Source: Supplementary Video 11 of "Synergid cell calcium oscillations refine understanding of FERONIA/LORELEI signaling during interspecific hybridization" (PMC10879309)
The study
The authors image calcium in Arabidopsis thaliana synergid cells (the cells flanking the egg, which meet the arriving pollen tube) while crossing wild-type or receptor-complex mutant females with pollen from the same species, other species or a pollen mutant.

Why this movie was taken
It is one of a set of crosses. The female is an lre (lorelei) mutant, lacking a synergid GPI-anchored co-receptor of the FERONIA kinase; the pollen is from the myb97,101,120 triple mutant, lacking three pollen tube transcription factors. The printed label gives female x male. Synergids express the FRET calcium sensor YC3.60 (MYB98 promoter), shown as a YFP/CFP ratio in colour within the outlined synergid region; the ratio rises with calcium. No colour key is given; yellow is probably high. Red is pollen tube fluorescence. Single view of a dissected ovule, confocal, rotated into a diamond. Methods give 10 s between images, from before contact to 1 h after; no clock or scale bar.

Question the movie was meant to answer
How, if at all, do synergid calcium and the two cell types change as this pollen tube arrives and interacts?

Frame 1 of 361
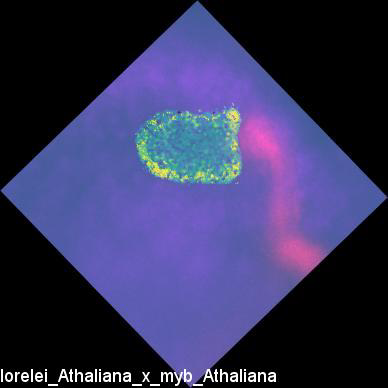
Two synergids sit at the micropylar end of the ovule, beside the egg, and receive the pollen tube. In wild-type Arabidopsis, the arriving tube is sensed at the filiform apparatus, the folded wall at the synergids' micropylar pole. FERONIA and its co-receptor LORELEI act there with the calcium channel NORTIA, synergid calcium oscillates, and the tube stops, bursts and releases its sperm as one synergid degenerates. This cross damages both sides of that exchange: the synergids lack LORELEI, and the tube lacks the MYB factors that switch on genes it needs to respond. In other work, either defect alone can leave tubes growing on inside the female gametophyte without bursting. The test is whether any calcium response survives, and whether this tube stops.

At the start, the tube has already grown in along a bent path, and its tip lies just outside the flatter end of the synergid region, presumably the filiform apparatus. The tube is intact, and a narrow gap suggests contact is not yet established, though a single blurred plane cannot prove it. The synergid interior has an even, moderate YC3.60 ratio, consistent with resting calcium. The speckled high values around the whole margin, including the corner nearest the tip, are probably mostly ratio noise where sensor signal is weak, so they are not evidence of a local response.

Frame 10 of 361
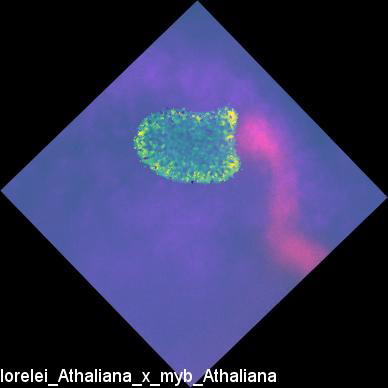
The synergid next to the tube tip produces a brief, local calcium rise at its micropylar corner. At frame 6, about 50 s in, the YC3.60 ratio there jumps to a solid high patch that reaches a short way along the adjacent side and down the micropylar face, quite unlike the usual scattered margin speckle. It has shrunk to the corner by frame 7 and is nearly gone at frame 8, so it rises within one 10 s interval and clears in about 20 s. The opposite micropylar corner, perhaps the second synergid, is slightly raised at frames 8 and 9, but that is close to the normal flicker. The synergid interior stays at its resting ratio, so nothing spreads through the cell.

The rise was probably a short calcium influx near the filiform apparatus, suggesting that some tube sensing persists without LORELEI. One isolated pulse is not an oscillation. The tube remains intact, with its tip barely advanced and now close to that corner; contact is still unresolved.

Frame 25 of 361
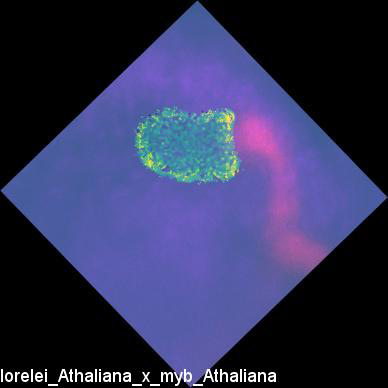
The synergid nearest the tube tip is now pulsing calcium repeatedly at its micropylar pole, so the earlier rise was not an isolated event. Its corner reaches a solid high YC3.60 ratio at frame 13, and by frames 14 and 15 the rise has spread along the adjacent side and down the micropylar face; at frame 16 it has collapsed. A second pulse of similar size builds at frame 18, peaks at frame 19 and is gone at frame 20, followed by a small rebound at frame 21. With the pulse at frame 6, the peaks are about 80 and 50 s apart. The opposite corner, probably the second synergid, shows a smaller rise at frame 23 that fades within 20 s. A focus shift is unlikely, because the tube image stays steady while each corner changes separately.

Brief influx near the filiform apparatus followed by rapid clearance would explain the fast rise and fall, and the resting interior means it stays local. In other work the FERONIA and LORELEI pathway is required for synergid calcium oscillation (PMC8976062), so some sensing seems to persist here, though three strong pulses do not establish a rhythm. The tube stays intact and its tip has hardly advanced.

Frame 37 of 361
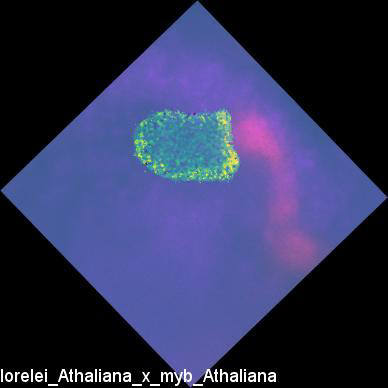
The synergid nearest the tube tip fires another calcium pulse at its micropylar pole, about as large as its earlier ones. The corner starts to rise at frame 26 and is solidly high in YC3.60 ratio at frame 27, with the rise reaching along the micropylar face and adjacent side. It shrinks toward the corner through frames 28 and 29 and is gone by frame 30. A rise within about 20 s and retreat over about 30 s fit influx near the filiform apparatus followed by pumping out or sequestration. It comes about 80 s after the pulse at frame 19, close to the first spacing, so this pole may be pulsing roughly every minute or so, though irregularly.

The opposite corner, probably the second synergid, only flickers: single-frame rises at frames 26 and 34 and a weak one at frame 37 are small and do not share the strong pulse's course. They hint at separate activity in the second cell but do not establish it.

The tube remains intact with its tip nearly stationary. Its rear and shank fade, but so do the tip and the surrounding tissue, so general fading is a likely part of this and it is no sign that cytoplasm has left the shank.

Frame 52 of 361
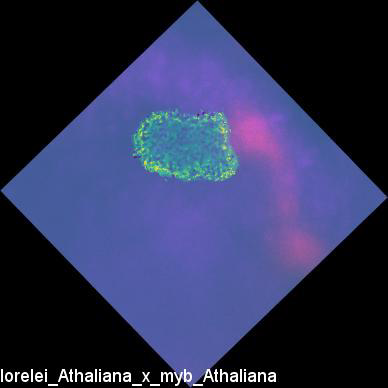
The synergid nearest the tube tip is still firing calcium pulses, and the two micropylar poles now rise close together in time. At frame 40 the nearer corner jumps to a solid high YC3.60 ratio, with the farther corner, probably the second synergid, raised in the same image; both are back near rest at frame 41, so the pulse is over within about 20 s. After a quiet spell the farther corner rises at frame 49, and the nearer corner follows at frames 50 and 51, when the rise runs down the micropylar face between them. Both are gone by frame 52. The nearer pole's last three peaks are about 120 and 110 s apart, longer than its earlier 50 to 90 s, so its pulsing continues but may be slowing.

Joint rises could mean that both cells sense the same tube signal, that calcium or its trigger passes between them along the shared face, or that one cell spans both corners in this plane. The central synergid region stays at rest, so no global surge has developed.

The tube tip remains intact and creeps slightly toward the nearer corner as that corner recedes. Its shank looks fainter along with the whole image, so this need not be a loss of cytoplasm.

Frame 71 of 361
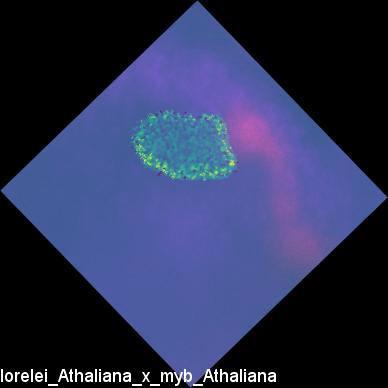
The synergids' calcium pulsing weakens sharply, and the pole nearest the tube tip falls quiet. Its last strong pulse ended by frame 52, and over the next three minutes it shows only a faint rise in YC3.60 ratio around frames 55 and 56. The farther corner, probably the second synergid's, has one brief rise at frame 53, about as strong as its rise at frame 49 and gone within 10 s, then only small patches such as at frames 59, 64 and 66. The nearer pole had been firing every one to two minutes, so the gap is a real change and not a single missed beat.

Influx near the filiform apparatus may be failing to sustain itself, as might be expected without LORELEI and with a tube poor at signalling, though a pause is equally possible. The synergid interior remains near rest and neither cell shows collapse.

The tube tip is intact and creeps forward a little, while the nearer corner recedes by a matching amount. The tube may be beginning to press on this synergid just as its pulses stop, but the coincidence does not show cause. No fluorescence enters the synergids, so there is no sign of bursting.

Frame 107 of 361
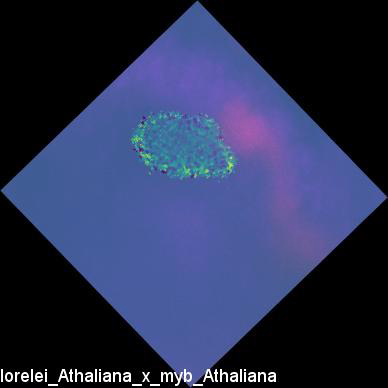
The synergids can still pulse: the micropylar pole farther from the tube tip, probably the second synergid's, fires again after about eight minutes of only minor flickers. Its corner is raised slightly at frame 92, is solidly high in YC3.60 ratio at frames 100 and 101, and is back near rest at frame 102, so influx and clearance there still take only about 20 s; a small patch returns at frame 106. The lull was therefore not a permanent failure, but it was real, since no comparable pulse occurs between frames 53 and 100. The nearer corner shows at most a weak patch at frame 90, and the interior stays near rest.

That nearer corner has lost its squared shape and now slopes back beside the tube tip. It has receded by about a fifth of the synergid region's length since the start, and the tube's front has moved forward by the same amount, staying against it. The tube is probably pressing into this synergid, although fading sensor signal at the edge could add to the change. The tube's tip signal stays compact, with no sign of bursting.

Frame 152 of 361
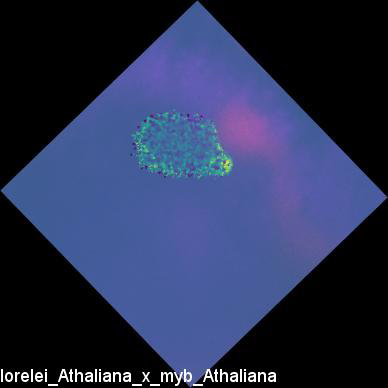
The synergid pole farther from the tube tip builds another calcium rise, about 25 minutes into the recording, so its machinery for influx is still working. The corner is quiet for some five minutes after the last pulse, flickers for single images at frames 135 and 143, then climbs steadily in YC3.60 ratio from about frame 149 and is solidly high by frame 152. This slower climb, over about 30 to 40 s, contrasts with the sudden jumps of the early pulses and would fit gradual recruitment of influx near the filiform apparatus. The rise stays confined to the corner and the interior remains near rest, so the response is still local. The corner nearest the tip shows no pulse, leaving the activity one-sided.

The active corner now stands out as a rounded lobe, with the micropylar face sloping in beside the tube. The tube's front has advanced along with the receding nearer corner, by about a quarter of the synergid region's length since the start, so the tube is probably deforming that synergid; high calcium could also make the lobe's sensor outline clearer.

The tip signal looks broader and rounder. The tip may be swelling as it pushes, but defocus would look similar; no spill indicates bursting.

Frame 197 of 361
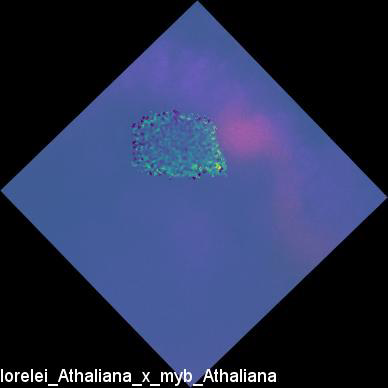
The synergid pole farther from the tube tip enters its most active spell so far, with calcium pulses now repeating every one to two minutes. The rise seen at frame 152 peaks at frame 154, the strongest pulse yet at this corner, and decays over about 50 s. After several minutes of weaker activity the corner's YC3.60 ratio is solidly high again at frame 177, at frames 179 to 181, and at frames 189 and 190, with a smaller rise at frames 183 and 184; by frame 197 it is rising once more. Each fires and clears within about 10 to 40 s, so influx near the filiform apparatus and clearance still work without LORELEI. The nearer corner shows no strong pulse and the interior stays near rest.

Activity has thus passed from the pole the tube first met to the opposite one. The second synergid may have become sensitive as the tube pushed closer, or it may pulse on its own.

The projecting corner persists between pulses, so high calcium alone does not explain its outline; by frame 197 it projects less. The tube's broad tip lies against the micropylar face with little further advance. With no spill or synergid collapse, the tube appears paused and unburst.

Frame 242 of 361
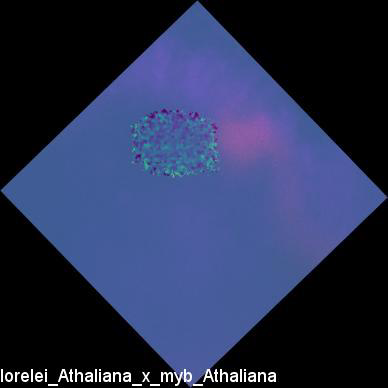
The synergid pole farther from the tube tip keeps firing calcium pulses, now as a train that slowly loses strength up to about 40 minutes. Its corner is solidly high in YC3.60 ratio at frame 198, then rises again at frames 209 to 211, 217 to 220 and 227, with the rise sometimes reaching partway up the micropylar face, and more weakly at frames 203 and 239. The main peaks are mostly about 70 to 130 s apart, close to the spacing of the nearer pole's early pulses, which suggests a loose oscillation and not scattered single events. Most rises clear within 10 to 30 s. The nearer corner does not join in, and the interior shows no surge.

The peaks shrink while the resting ratio and the whole synergid signal also decline, so weaker influx and sensor bleaching could both contribute.

The projecting corner largely disappears by frame 242, as the tube's signal spreads toward it along the micropylar face. The tube is probably now pressing on this synergid too, though changing focus or fading edge signal could exaggerate it. The tip's signal is fainter and more diffuse but stays outside the synergids, with no evidence of bursting or of synergid collapse.

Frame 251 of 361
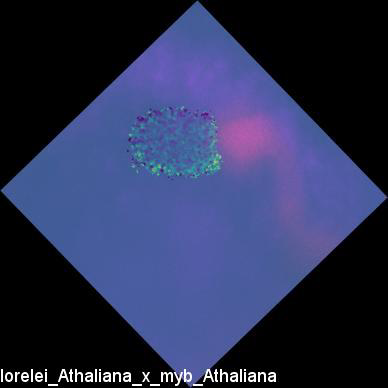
The synergid pole farther from the tube tip begins another calcium pulse, about two minutes after its last weak rise at frame 239. It stays near rest through frame 248. The YC3.60 ratio then rises at the corner and lower micropylar face at frames 249 and 250, and by frame 251 the corner is high. The rise also reaches back along the adjacent side, away from the tube, more widely than in the last few pulses. It builds over about 20 to 30 s, which fits influx near the filiform apparatus followed by diffusion or calcium-triggered release along the cell edge. The nearer corner stays quiet and the interior near rest, so this is not yet a cell-wide surge.

The tube's tip, shank and rear all brighten together without advancing, and so does the surrounding tissue, probably as the ovule returns to focus. The shank's earlier fading therefore need not mean that cytoplasm left it, and bleaching alone cannot explain it. Better focus may also exaggerate the calcium rise. The tube remains intact and stalled.

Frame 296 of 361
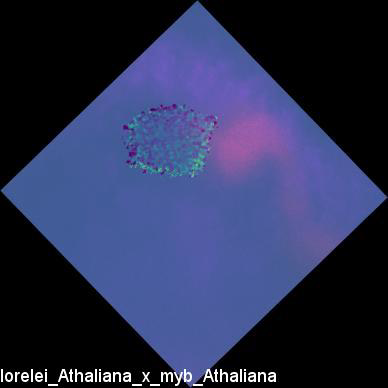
The synergid pole farther from the tube tip falls back to weak, occasional calcium rises. Its pulse peaks at frame 253 and is gone at frame 254, so the broader wave never became a cell-wide surge. A smaller patch of raised YC3.60 ratio fills the corner around frame 266, and a weak rise returns at frame 296 along the corner, lower micropylar face and adjacent side; between them the corner stays near rest for over four minutes. The nearer corner shows one slight, single-image rise at frame 274, and the interior stays near rest. Influx near the filiform apparatus still works, but the train of pulses has lapsed.

The tube is meanwhile changing. Its tip signal swells by about a third or more and spreads along the micropylar face toward the farther corner, which now slopes back, while the surrounding tissue keeps its brightness, so refocusing alone is a weak explanation. By frames 290 to 296 faint tube fluorescence also appears over the nearer micropylar corner, inside the sensor outline. The tube may be starting to grow past the filiform apparatus on that side, into or across the tube-side synergid; blur from the swollen tip could also spill over this edge. No burst or synergid collapse is evident.

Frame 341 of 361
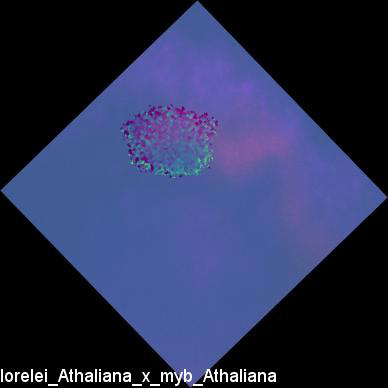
The pollen tube resumes its advance and passes into or across the tube-side synergid, without a sudden burst. From about frame 298 tube fluorescence spreads back from the nearer micropylar corner as a broad tongue along the tube-side half, crossing roughly half the synergid region's length by frame 335, about six minutes. Over the same time the tip outside loses about two fifths of its signal while the surrounding tissue keeps its brightness, so cytoplasm is probably moving forward rather than the image fading. In other work tubes enter the receptive synergid after pausing at the filiform apparatus (PMC4412406), and tubes of this myb mutant overgrow there (PMC3836714). Growth over the cell at another depth, or a slow leak, could look alike in one plane.

The farther pole responds with renewed calcium pulses. Its YC3.60 ratio rises at frames 302, 306 and 309, then stays high from frame 313 to 318, its longest rise so far; at frames 315, 317 and 318 the rise runs up the whole micropylar face and the nearer corner joins in. Smaller rises follow at frames 322, 325 and 331. The tube-side half changes in ratio only slightly, so its altered look is mostly tube signal lying over it. Neither synergid's outline collapses.

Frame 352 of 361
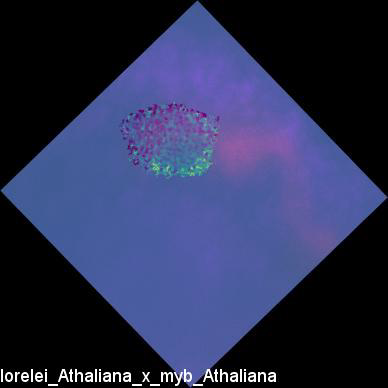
The synergid pole farther from the tube tip fires another calcium pulse at about 58 minutes, so its influx machinery has lasted nearly the whole recording. After the weak rise left at frame 341 fades, the corner stays low through frame 351 apart from slight flicker. At frame 352, within 10 s, the YC3.60 ratio is high across the corner and well back along the adjacent side. Such a fast start fits channel opening near the filiform apparatus, with spread by diffusion or calcium-triggered release. The interior barely rises.

The tube-side half keeps the tongue of tube fluorescence that spread over it earlier, with no clear further advance, so the tube may have slowed there. Its YC3.60 ratio is somewhat lower than the other half's. That could mean lower calcium or poorer health, but sensor signal has fallen throughout the recording, and this half still holds its outline.

The tube's tip outside the synergids brightens slightly while its shank does not, so a little cytoplasm or a small focus change is involved. There is still no sudden release to mark a burst.

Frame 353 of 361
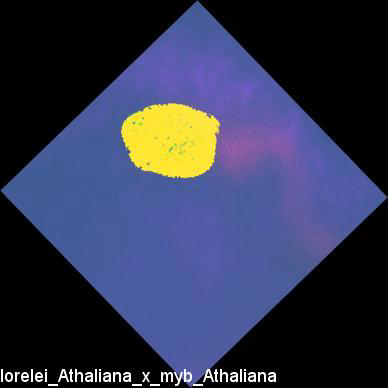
Calcium appears to flood both synergids: within one 10 s interval the YC3.60 ratio is at or near the top of its scale almost everywhere, about 59 minutes in. One image earlier the rise was confined to the pole farther from the tube tip and its adjacent side. This would be the first cell-wide surge, perhaps because that local pulse triggered mass channel opening or membrane failure, letting calcium in faster than it could be cleared.

The tube and the surrounding tissue keep exactly their previous brightness, which argues against stray light or a general detector change, though a momentary loss in one sensor channel would do the same. No front is seen, but a fast wave could cross unseen between images. In the same study's wild-type cross, the synergids also go from a local rise to an almost complete surge between adjacent images, as the tube bursts. Persistence or gradual recovery would settle the point here.

Unlike that cross, the tube shows no sudden loss of signal from its tip and no new spill, so a burst is not evident as the trigger. The tube signal that had already spread over the tube-side half may be the more relevant change. Neither outline collapses in this image.

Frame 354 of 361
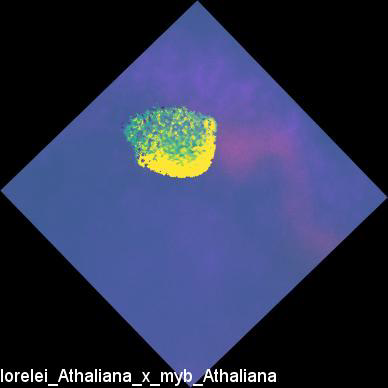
Both synergids are still well above rest, so the cell-wide surge was probably real calcium. The YC3.60 ratio falls steeply from the top of its scale but does not return to baseline: the centre and the tube-side half still read about twice their level before the surge, and the farther half remains near the top. A one-image fault in light or detection would leave no such graded remainder, although the first steep drop is faster than the later decline.

The highest region fills the farther corner, runs back along the adjacent side, and climbs the micropylar face to the nearer corner. That is where the pulse began one image before the surge, so influx probably lasts longest near the filiform apparatus of the farther synergid, while the tube-side half clears sooner.

The sensor outline is about a tenth smaller than at the surge, mainly at the end away from the tube. The cells may have contracted or lost a little volume, but high ratios also make weak edges visible, so the change could be partly apparent. The tube remains in place, with no sudden release, and neither synergid has collapsed.

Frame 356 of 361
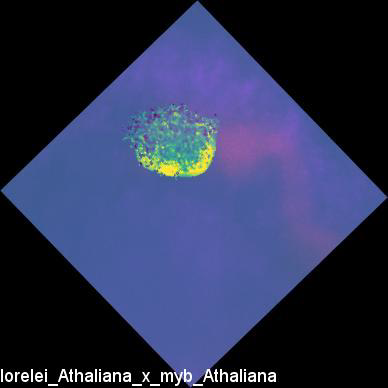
The synergids are clearing the calcium surge step by step, so the response is moving toward recovery rather than a lasting overload. The YC3.60 ratio has fallen in every part of both cells since frame 354, but about 30 s after the peak the centre and tube-side half are still above their level before it, and the farther half is higher still. This smooth decline across the whole region is what pumping out or sequestration of a real calcium load would give, and it outlasts the earlier local pulses, which cleared within about 20 to 50 s.

The high ratio first retreats from the nearer corner and the upper micropylar face, then thins from the interior outward. By frame 356 it has split into patches on the adjacent side and lower face of the farther synergid. Calcium may linger along those flanks because influx continues there, though weak edge signal makes the patches uneven.

The tube-side half becomes noisy but keeps its general outline. The tube stays in place, its signal still lying over that half, with no sign of sudden bursting.

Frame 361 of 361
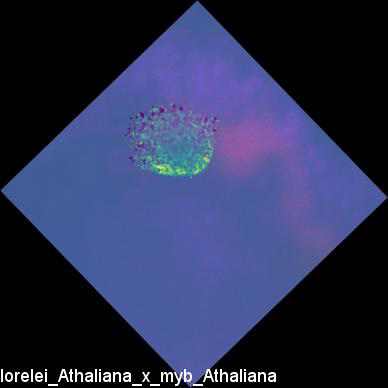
The synergids have cleared most of the calcium surge, but slowly and not completely. About 80 s after its peak the YC3.60 ratio is still somewhat above its earlier level in the centre and the tube-side half, and clearly raised around the farther corner. There the high ratio forms a nearly continuous band at frame 357, splits into two patches by frame 359, and leaves weak remnants at frame 361. Recovery from a large load by pumps and stores would give such a curve; continuing influx at the farther pole could prolong it.

Both cells keep their outlines, only slightly smaller than before. In the same study's wild-type cross, a similar surge coincides with the tube's burst and is followed within about 30 s by loss of a large part of the synergid region, probably one synergid collapsing. Here that outcome is not seen, although two minutes is too short to exclude later death.

After an hour, this LORELEI-deficient synergid pair has produced many local pulses, first at the nearer pole and then mostly at the farther one, and finally a cell-wide surge. The tube has moved into or across the tube-side half without an evident sudden burst. Whether it drives the calcium changes is unproven.

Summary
Synergids sense an arriving pollen tube at the filiform apparatus, and in wild type their calcium oscillates before the tube bursts. Here the tube lies just outside the micropylar face from the start. The nearer pole fires six strong local pulses in the first nine minutes (frames 6, 14, 19, 27, 40 and 51), then goes quiet. The opposite pole, probably the second synergid, rises weakly early (frames 23, 49, 53), pulses at frames 100 and 154, and repeats every one to two minutes between frames 177 and 239. Meanwhile the nearer corner recedes by about a quarter of the synergid region's length, with the tube's front moving in against it. From about frame 298 tube fluorescence spreads back over the tube-side half, crossing roughly half its length in six minutes while the tip outside dims. Pulses at the farther pole then strengthen and briefly include the nearer corner (frames 315 to 318). At frame 353 calcium appears to surge through both synergids within 10 s and then declines over at least 80 s. No sudden burst or synergid collapse is seen.

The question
The movie answers this partly. Synergid calcium clearly responds despite LORELEI loss and the defective tube: local pulses, often one to two minutes apart but irregular and weakening, pass from the nearer to the farther pole, and a cell-wide surge comes near the end. Its graded recovery, with tube and tissue brightness unchanged, favours real calcium over an imaging fault. The tube pauses, pushes in, then continues into or across the tube-side synergid; one blurred plane cannot tell penetration from growth over it or slow leakage. This fits the overgrowth known for both mutants (PMC4412406, PMC3836714). Contact cannot be timed, there is no tube-free stretch, and one ovule cannot separate the two mutants' effects, so the tube cannot be shown to cause the pulses.

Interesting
Activity leaves the nearer pole as that corner is pushed back, and grows at the farther pole later. Compression may silence the first synergid, or the second may respond as the tube nears it. I am fairly sure of the shift, less of which cell is which. Membrane-marked 3D imaging, with unpollinated *lre* ovules as controls, would test this.

The surge at frame 353 resembles the one in the same study's wild-type cross, where it accompanies the burst and loss of much of the synergid region. Here it comes some minutes after the tube's advance, with no burst and both outlines kept. It may mean that the final calcium load can occur without tube rupture, or that rupture was hidden. Confidence that it is calcium is good; its trigger is unknown. Separate YFP and CFP traces, a viability dye and longer recording would help.

The ratio at the centre sinks through the hour, as it also does in the *lre* by wild-type cross, so much of this decline is probably bleaching and not falling calcium. The changed look of the tube-side half after frame 298 is mostly tube fluorescence. A calcium-insensitive sensor control would settle both.

